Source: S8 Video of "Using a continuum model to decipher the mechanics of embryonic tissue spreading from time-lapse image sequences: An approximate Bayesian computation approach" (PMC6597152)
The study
The authors cut animal cap ectoderm explants of various sizes from Xenopus laevis embryos (about stage 10), culture them on fibronectin, film them from above, and fit a 2D continuum mechanical model of the tissue to the images.

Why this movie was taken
It tests model parameters across size groups. Test Explant D (size group III, initial area 2.23 mm²) is simulated with the lowest-error parameters of Explant #14 (group II, 1.12 mm²). Left: brightfield stereoscope image of the explant, in which only the pigmented apical surface of the epithelium is visible; dark red curve, simulated edge; light yellow dots, experimental edge. Right: colour map of the absolute difference between experimental density ratio (this time point versus 25 min later) and computed density ratio, pale yellow (0) to black (above 1.6). Boundary and density-ratio errors for each frame are printed below. Images every 5 min, clock 0 to 570 min. Scale bar 500 µm.

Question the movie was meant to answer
How do the simulated edge and density changes compare with those of the real explant over time?

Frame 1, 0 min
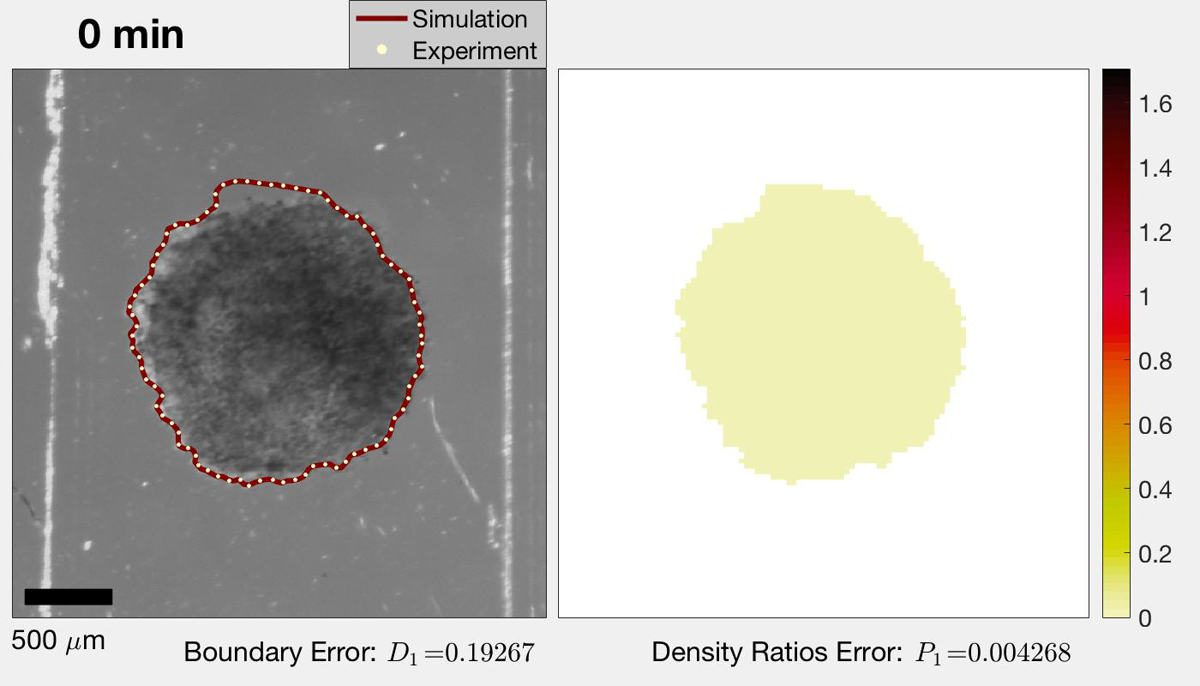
This explant is a sheet of Xenopus animal cap ectoderm: a pigmented superficial epithelium, joined by tight junctions, over deep cells hidden from this view. In the embryo, this tissue thins and expands in epiboly. In explants like this, deep cells are known to bind fibronectin through integrins, and marginal cells extend lamellipodia that pull outward. Cell-cell adhesion transmits that pull inward, while tissue elasticity and substrate attachment resist it. Deep cells can also intercalate, adding area as the sheet thins (in embryos, 2 to 4 tiers of deep cells become one while superficial cells flatten; PMC4865533).

The experiment asks whether the mechanical parameters fitted to an explant half this size also predict this one's spreading, and so whether the balance of traction, stiffness and adhesion carries over with size.

The tissue is now compact and roughly circular, about 1.65 mm across, with dense, mottled pigment consistent with apical surfaces not yet stretched. Its margin is slightly scalloped. A pale rim on one flank is possibly exposed deep cells or a curled edge, and at one end the traced boundary runs about 0.1 mm beyond the visible pigment, so that edge is less certain. The simulated and experimental edges coincide because the model starts from the real outline. The density map does compare real and computed change, but only over 25 min, when the tissue alters by a few hundredths, so its paleness is a weak test.

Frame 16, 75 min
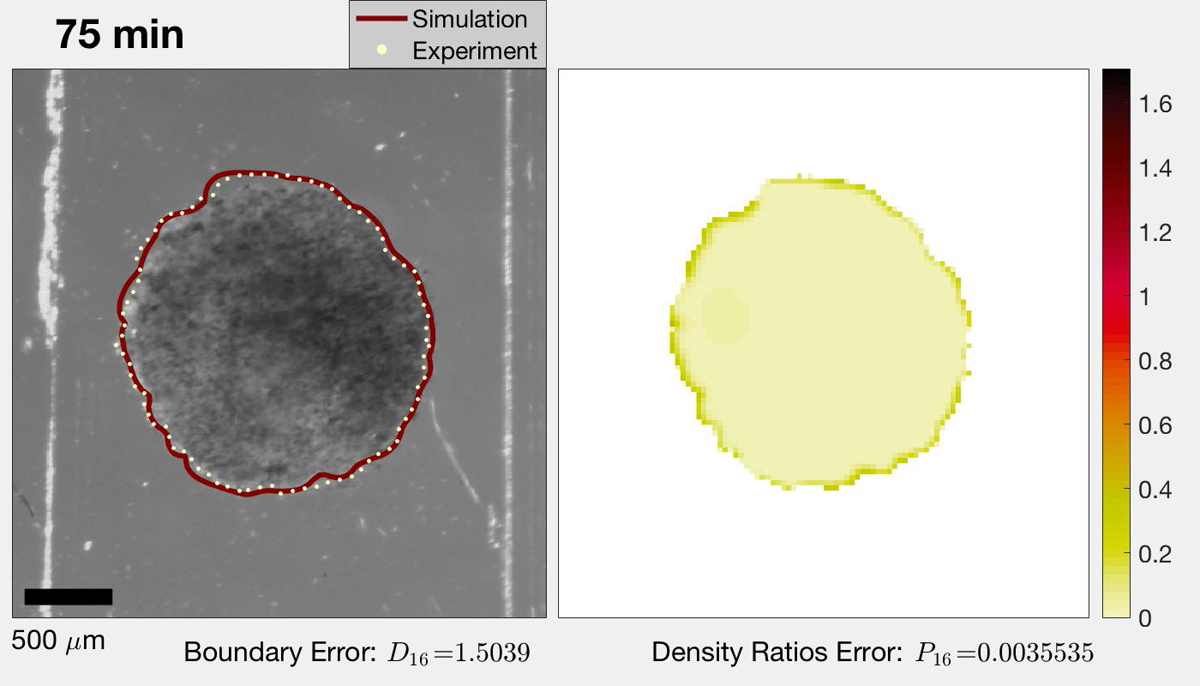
The explant is already spreading and stretching: its outlined area has grown by about 13% in 75 min, its margins advancing at roughly 0.5 to 0.8 µm per min. The middle of the sheet, followed through its pigment texture, has expanded by about 12%, so the whole tissue is widening rather than only its rim. Cell-cell adhesion carrying marginal traction inward would do this; deep-cell intercalation or flattening of freshly cut tissue could too, and none is resolved. If integrin adhesions take time to form, they cause no obvious lag. The pale rim has narrowed, and pigment reaches nearer the edge there and at the end where the outline was uncertain. This fits a curled cut edge flattening, or the superficial epithelium stretching over exposed deep cells. Pigment has lightened across the sheet, as expected if apical surfaces are widening.

The simulated tissue spurts outward within 10 min, then stays slightly ahead along most of the margin (boundary error about 1.5). That initial spurt gives the model its lead; from about 30 min the real sheet gains area slightly faster. The pale-rimmed flank has now locally overtaken it. Density mismatch is mostly at the rim. Interior mismatch is mostly under about 0.03, but the tissue itself changes by only about 0.04 in 25 min, so this is a loose test.

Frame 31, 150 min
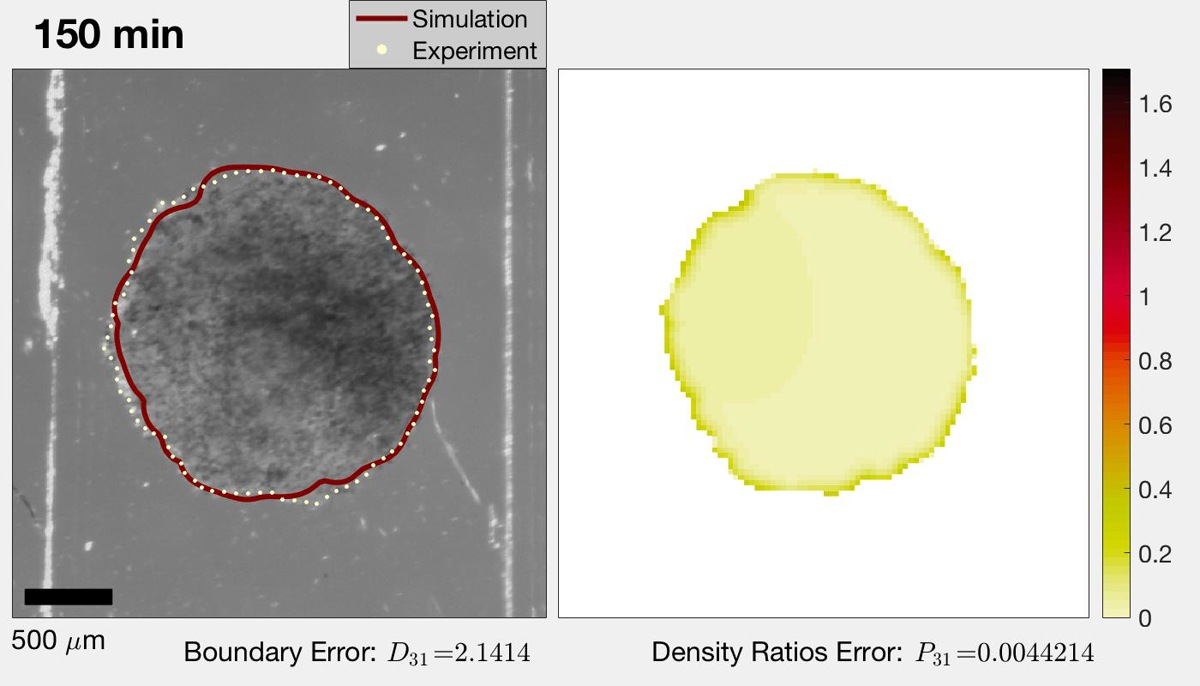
The explant is now spreading unevenly. The flank that was pale-rimmed has advanced about 70 µm, roughly 1 µm per min, while the opposite margin has moved less than half as far. The sheet is about 1.9 mm wide. Marginal cells on the leading flank have probably attached or protruded sooner; weaker local resistance could give the same result. The traced edge there runs slightly beyond the dark pigment, so pale deep cells may lead the superficial epithelium. The middle of the sheet keeps stretching but more slowly than at first, easing from about 4% to under 3% in area per 25 min.

The real tissue is also filling in its indentations, perhaps by cells crawling into the concave gaps or by tension along the edge. The model keeps those notches and spreads more evenly, so it now lags at the fast flank and notches but still leads elsewhere, and boundary error rises steadily to 2.14.

Density mismatch remains strongest at the rim. A weak mismatch, flickering on and off between frames, has widened inward from the fast flank. Its value, roughly 0.03 to 0.05, looks small on this scale but is as large as the tissue's own change in 25 min; its sharp border is only a colour step.

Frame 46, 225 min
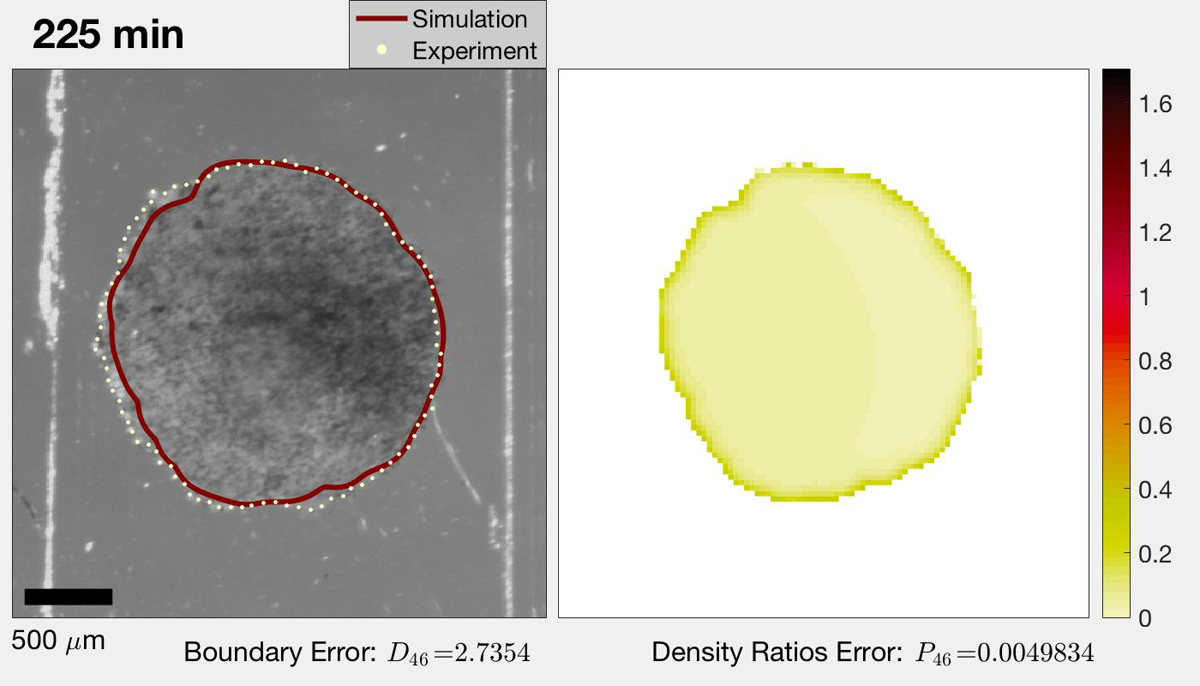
The explant is now spreading on all sides, and several margins have sped up. Most flanks between the extremes advance 45 to 60 µm, more than in the previous interval, while the fast flank gains about 60 µm and the margin opposite it still only about 30 µm; the sheet is about 2 mm wide. This fits marginal cells all around having attached and pulling, though neither adhesions nor lamellipodia are resolved. Pigment keeps lightening, as expected if apical surfaces are widening. The darker area towards the slower flank persists. It has stretched about 30% since the start, less than a paler neighbouring region (about 40%) but more than tissue behind the fast flank (about 20%), so its darkness mostly reflects pigment or thickness that was uneven from the beginning.

The simulated sheet advances more evenly, by roughly 35 µm, and the real edge has met or passed it along much of the margin. The real outline is rounder, while the model keeps its notches, and boundary error climbs steadily to 2.74. The parameters therefore probably give too little net outward drive at the fast flank. Weak density mismatch, about 0.03 to 0.05, now covers over half the interior. That is comparable with the real stretch of about 3% in 25 min, so it is not negligible; the rim still differs most.

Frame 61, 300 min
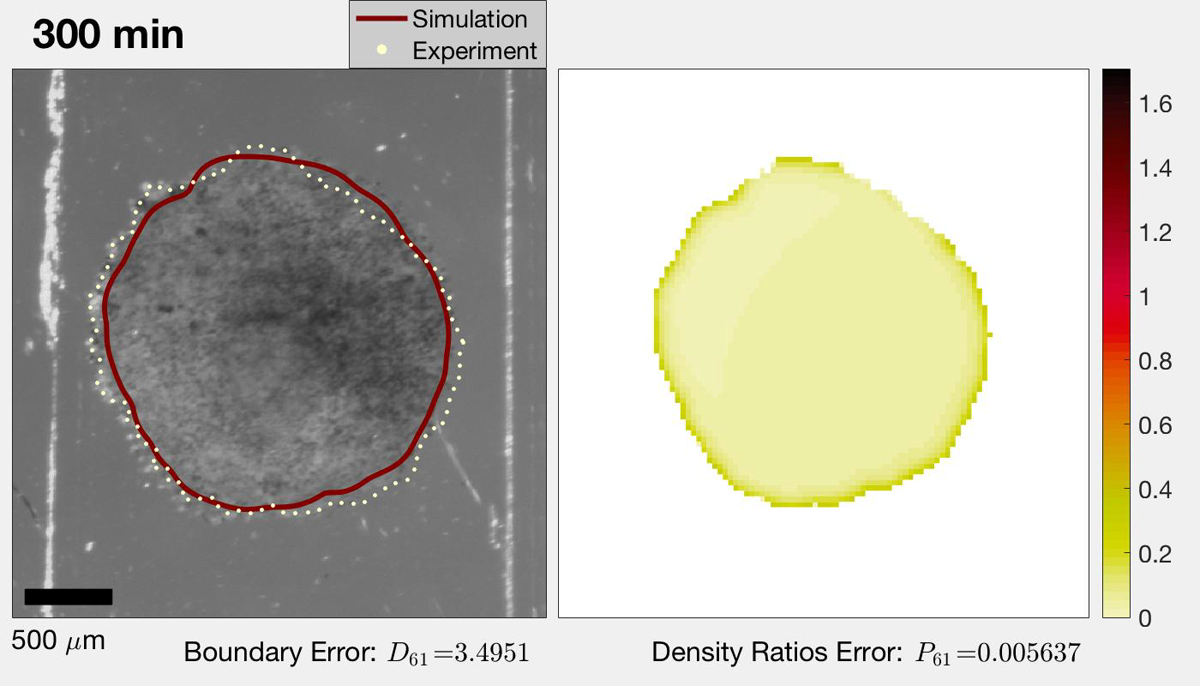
The explant keeps spreading, and the margin that had lagged now moves as fast as the early leader. By about 290 min each has gained roughly 50 µm, about 0.8 µm per min, and the slower flank has drawn level with the simulated edge. Late-attaching marginal cells there have probably reached full traction, while the early leaders show no sign of slowing. The fast flank looks ragged, possibly from cells or small clusters protruding individually. The dark area persists but is paling, and its stretch has risen from about 2.5% to about 4% per 25 min, so the pull now probably reaches it more strongly, or it has become easier to stretch.

Between 290 and 300 min the traced edge jumps some 75 µm outward on the slower flank and falls inside the simulated edge elsewhere, but the pigment shows no matching surge. At over 7 µm per min, and coinciding with a drop in image brightness, this is probably an edge-tracing error.

The simulated tissue still spreads evenly and keeps its notches. Boundary error reaches 3.35 by 290 min, with one dip; 3.50 includes the doubtful outline. Weak mismatch of about 0.03 to 0.05 fills almost the whole interior by about 245 min. The real middle is stretching by 3 to 4% per 25 min, against about 2% for the simulated sheet, so the model falls short inside as well as at the edge.

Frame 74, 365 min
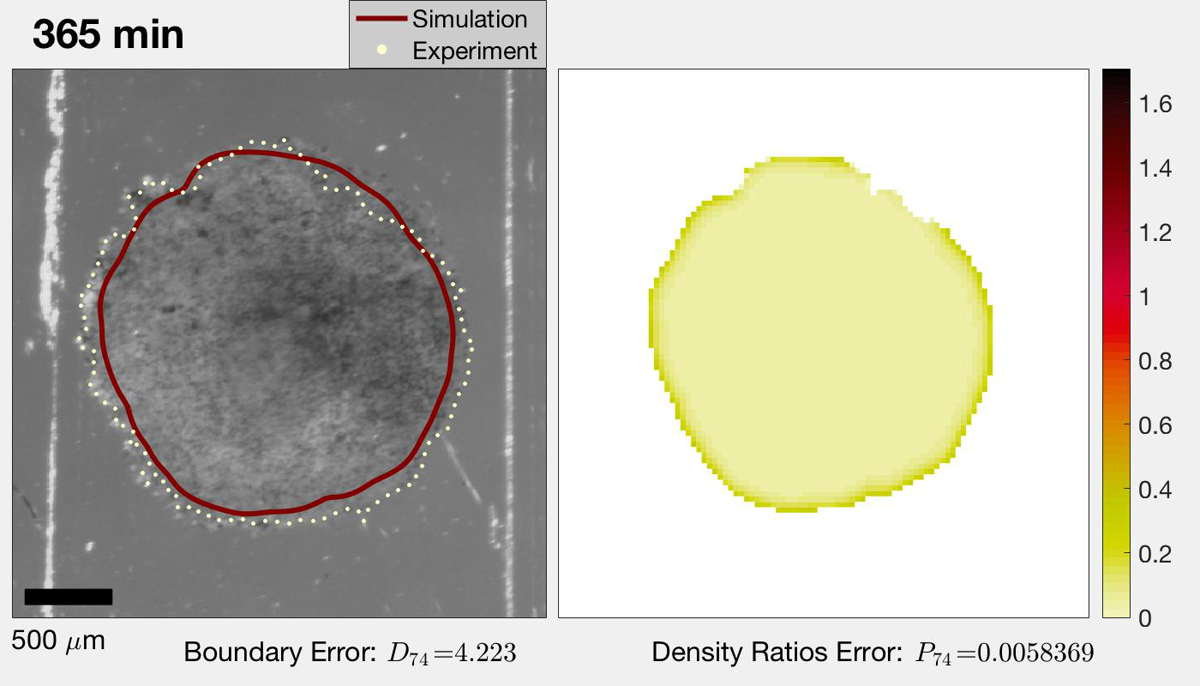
The explant keeps spreading over the fibronectin on all sides, and the flank that once lagged is now the faster one. Its tissue gains about 85 µm, over 1 µm per min, passes the simulated edge and reaches the outline that had jumped ahead of it. The early fast flank continues steadily at about 50 µm, while the simulated edge moves only about 25 µm. Marginal cells are therefore probably still generating effective traction. Pale and pigmented clumps form the fringe, so some superficial cells may be at the front with the deep cells.

The middle of the sheet is stretching faster, by about 4.5% in area per 25 min against about 3% earlier, and the dark area fastest of all, at about 6%, while its pigment pales. Stronger traction, softer tissue or faster deep-cell intercalation could each explain this.

The deepening dent on another side is doubtful, because pigment continues past the dots; it is a tracing error rather than retraction.

Boundary error therefore fluctuates (3.4 to 4.5) rather than climbing smoothly. Density error stays between 0.0054 and 0.0061, with mismatch strongest at the rim, but the interior level of about 0.03 to 0.05 is as large as the stretch itself. The simulated sheet grows by only about 2% per 25 min, so the model underestimates interior strain as well as advance on several margins.

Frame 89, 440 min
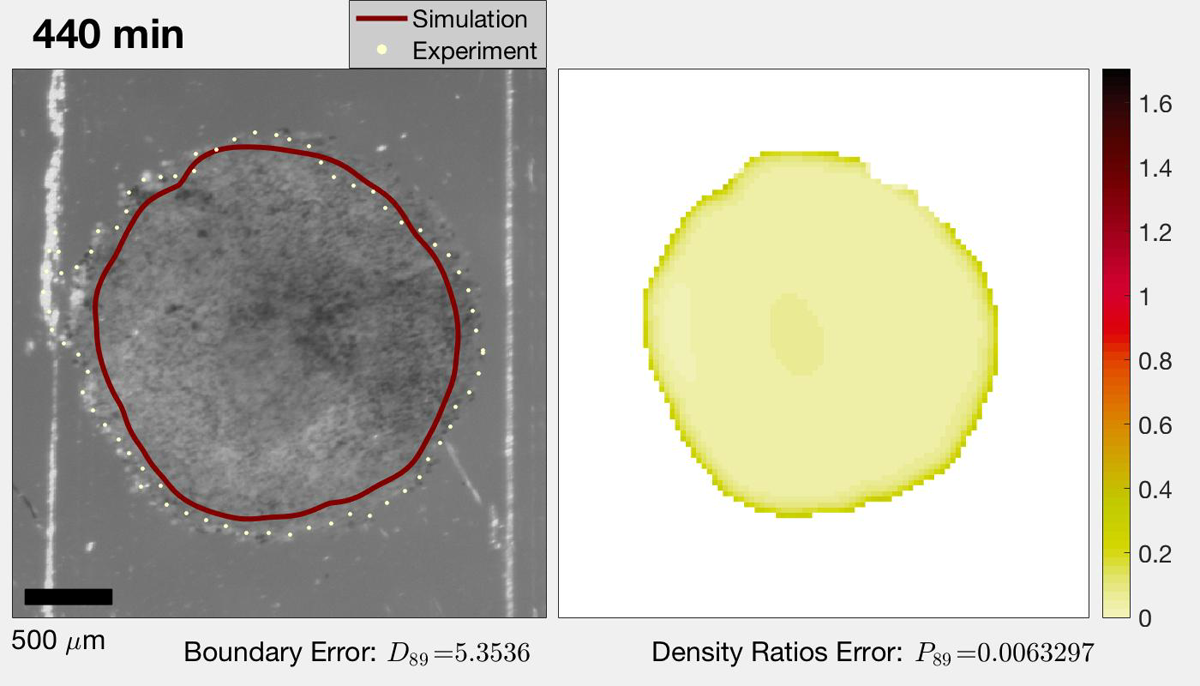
The explant is still spreading on all sides, with no sign of stalling. The slower flank has gained about 65 to 90 µm, close to 1 µm per min, and neighbouring margins about 60 to 80 µm, while the simulated edge moves about 30 µm. Marginal cells are therefore probably still pulling effectively. Continuing deep-cell intercalation could also add area, but those cells are hidden. The fringe has become more speckled, with small pigmented clumps over a paler margin, as if cells at the front are spacing out. The central dark area is still visible but paler, and still stretches faster (nearly 6% in area per 25 min) than the rest of the middle (about 4.5%).

On the early fast flank, the traced edge has jumped to the bright scratch since about 385 min, well beyond the fringe, so part of the rise in boundary error (from 3.6 at 370 min to 5.4) is false. The doubtful dent has become shallower, and speckled tissue still lies well beyond its dots, supporting a tracing error that hides some of the model's shortfall there.

Interior density mismatch stays at about 0.03 to 0.05, with a faint central patch of slightly more that comes and goes. Since the simulated sheet grows by only about 2% per 25 min, the model captures roughly half the real interior strain; its failure is not confined to the edge.

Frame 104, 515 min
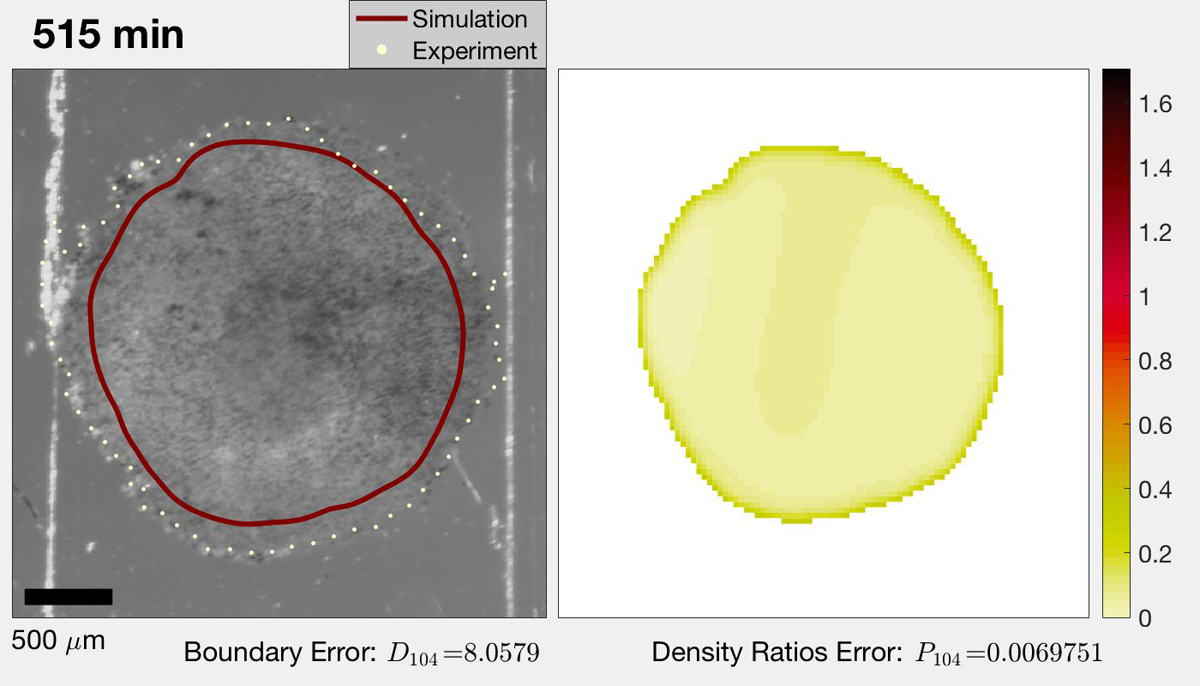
The explant is still spreading, with no sign of a plateau. Its speckled margin advances on most sides at about 1 µm per min, while the simulated edge gains only about 30 µm. Marginal cells are therefore probably still pulling effectively on the fibronectin, and hidden deep-cell intercalation may be supplying area. The fringe of the early fast flank has now met the scratch beside it. The central dark patch has become paler and more diffuse as it keeps stretching by 5 to 6% in area per 25 min; it has now more than doubled its starting area, so expansion reaches right through the middle of the sheet.

The traced edge overstates the pace late on: between 500 and 515 min it jumps some 50 to 80 µm on most sides without a matching surge of tissue, and on the slower flank it catches parts of the other scratch ahead of the tissue. Elsewhere it encloses speckled margin it had missed. The dent has nearly closed, but speckled tissue there still extends over 100 µm beyond the dots. Boundary error thus wavers between 5.4 and 6.7, then leaps to 8.1, partly by correction. The real margin now leads by up to about 200 µm in places.

Density error rises only slightly, to 0.0070. The faint interior patch becomes a band of about 0.05 to 0.08, where the model falls furthest short of the real stretch.

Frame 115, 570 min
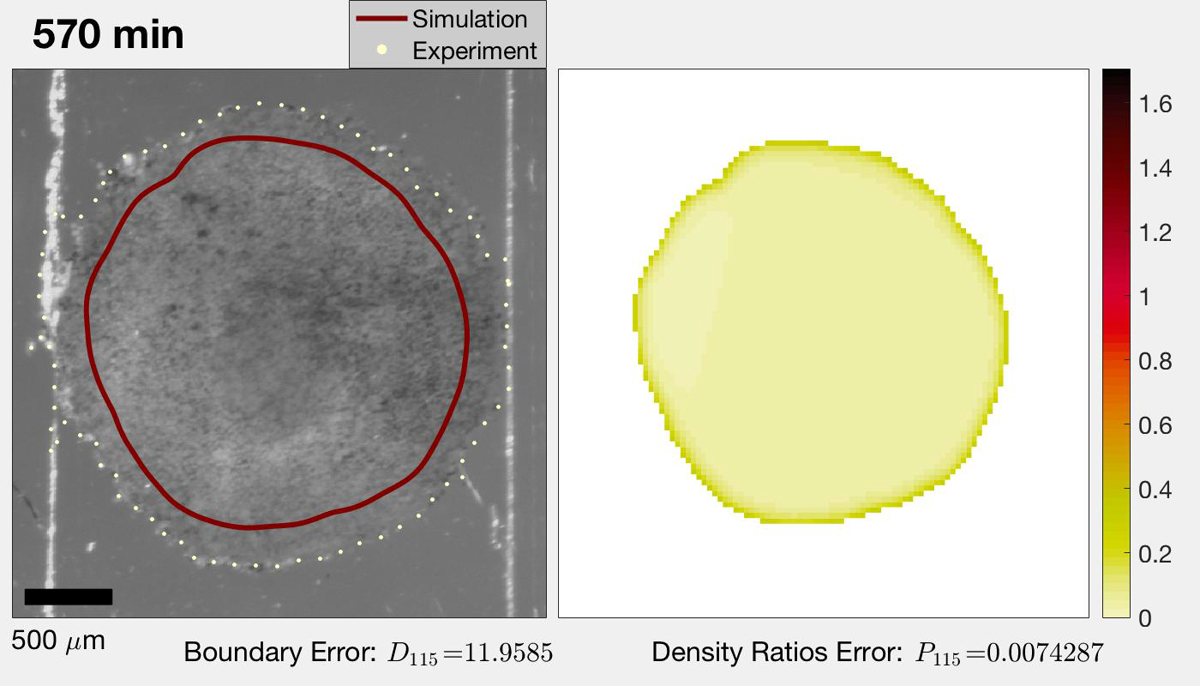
The explant is still spreading at the last frame. Free margins advance at roughly 1 µm per min, against about 0.4 for the simulated edge, so marginal cells are probably still pulling, perhaps with hidden deep-cell intercalation adding area. The sheet is now about 2.6 mm across, well over twice its starting area, with the real edge about 200 µm ahead around much of the rim. Its middle has expanded by a similar factor, about 2.3, so spreading comes from the whole sheet stretching rather than from the margin alone.

On the slower flank, the outline reaches the scratch by about 535 min and stays there, but the tissue lags it by some 75 µm and only closes the gap gradually, so this is tracing caught on the scratch rather than cells stalling. In another explant of this study (S1 Video), tissue crosses such a scratch. The pinned outline probably helps flatten boundary error, which climbs to about 12.1 by 560 min and then holds.

The interior mismatch band shrinks and vanishes, and density error levels off near 0.0075. Because each map compares only 25 min of change, small-looking shortfalls accumulate. The parameters underpredict this explant's spreading, but a second parameter set tried on it (S7 Video) ends with almost the same boundary error (11.9), so borrowing from a smaller explant may not be the cause.

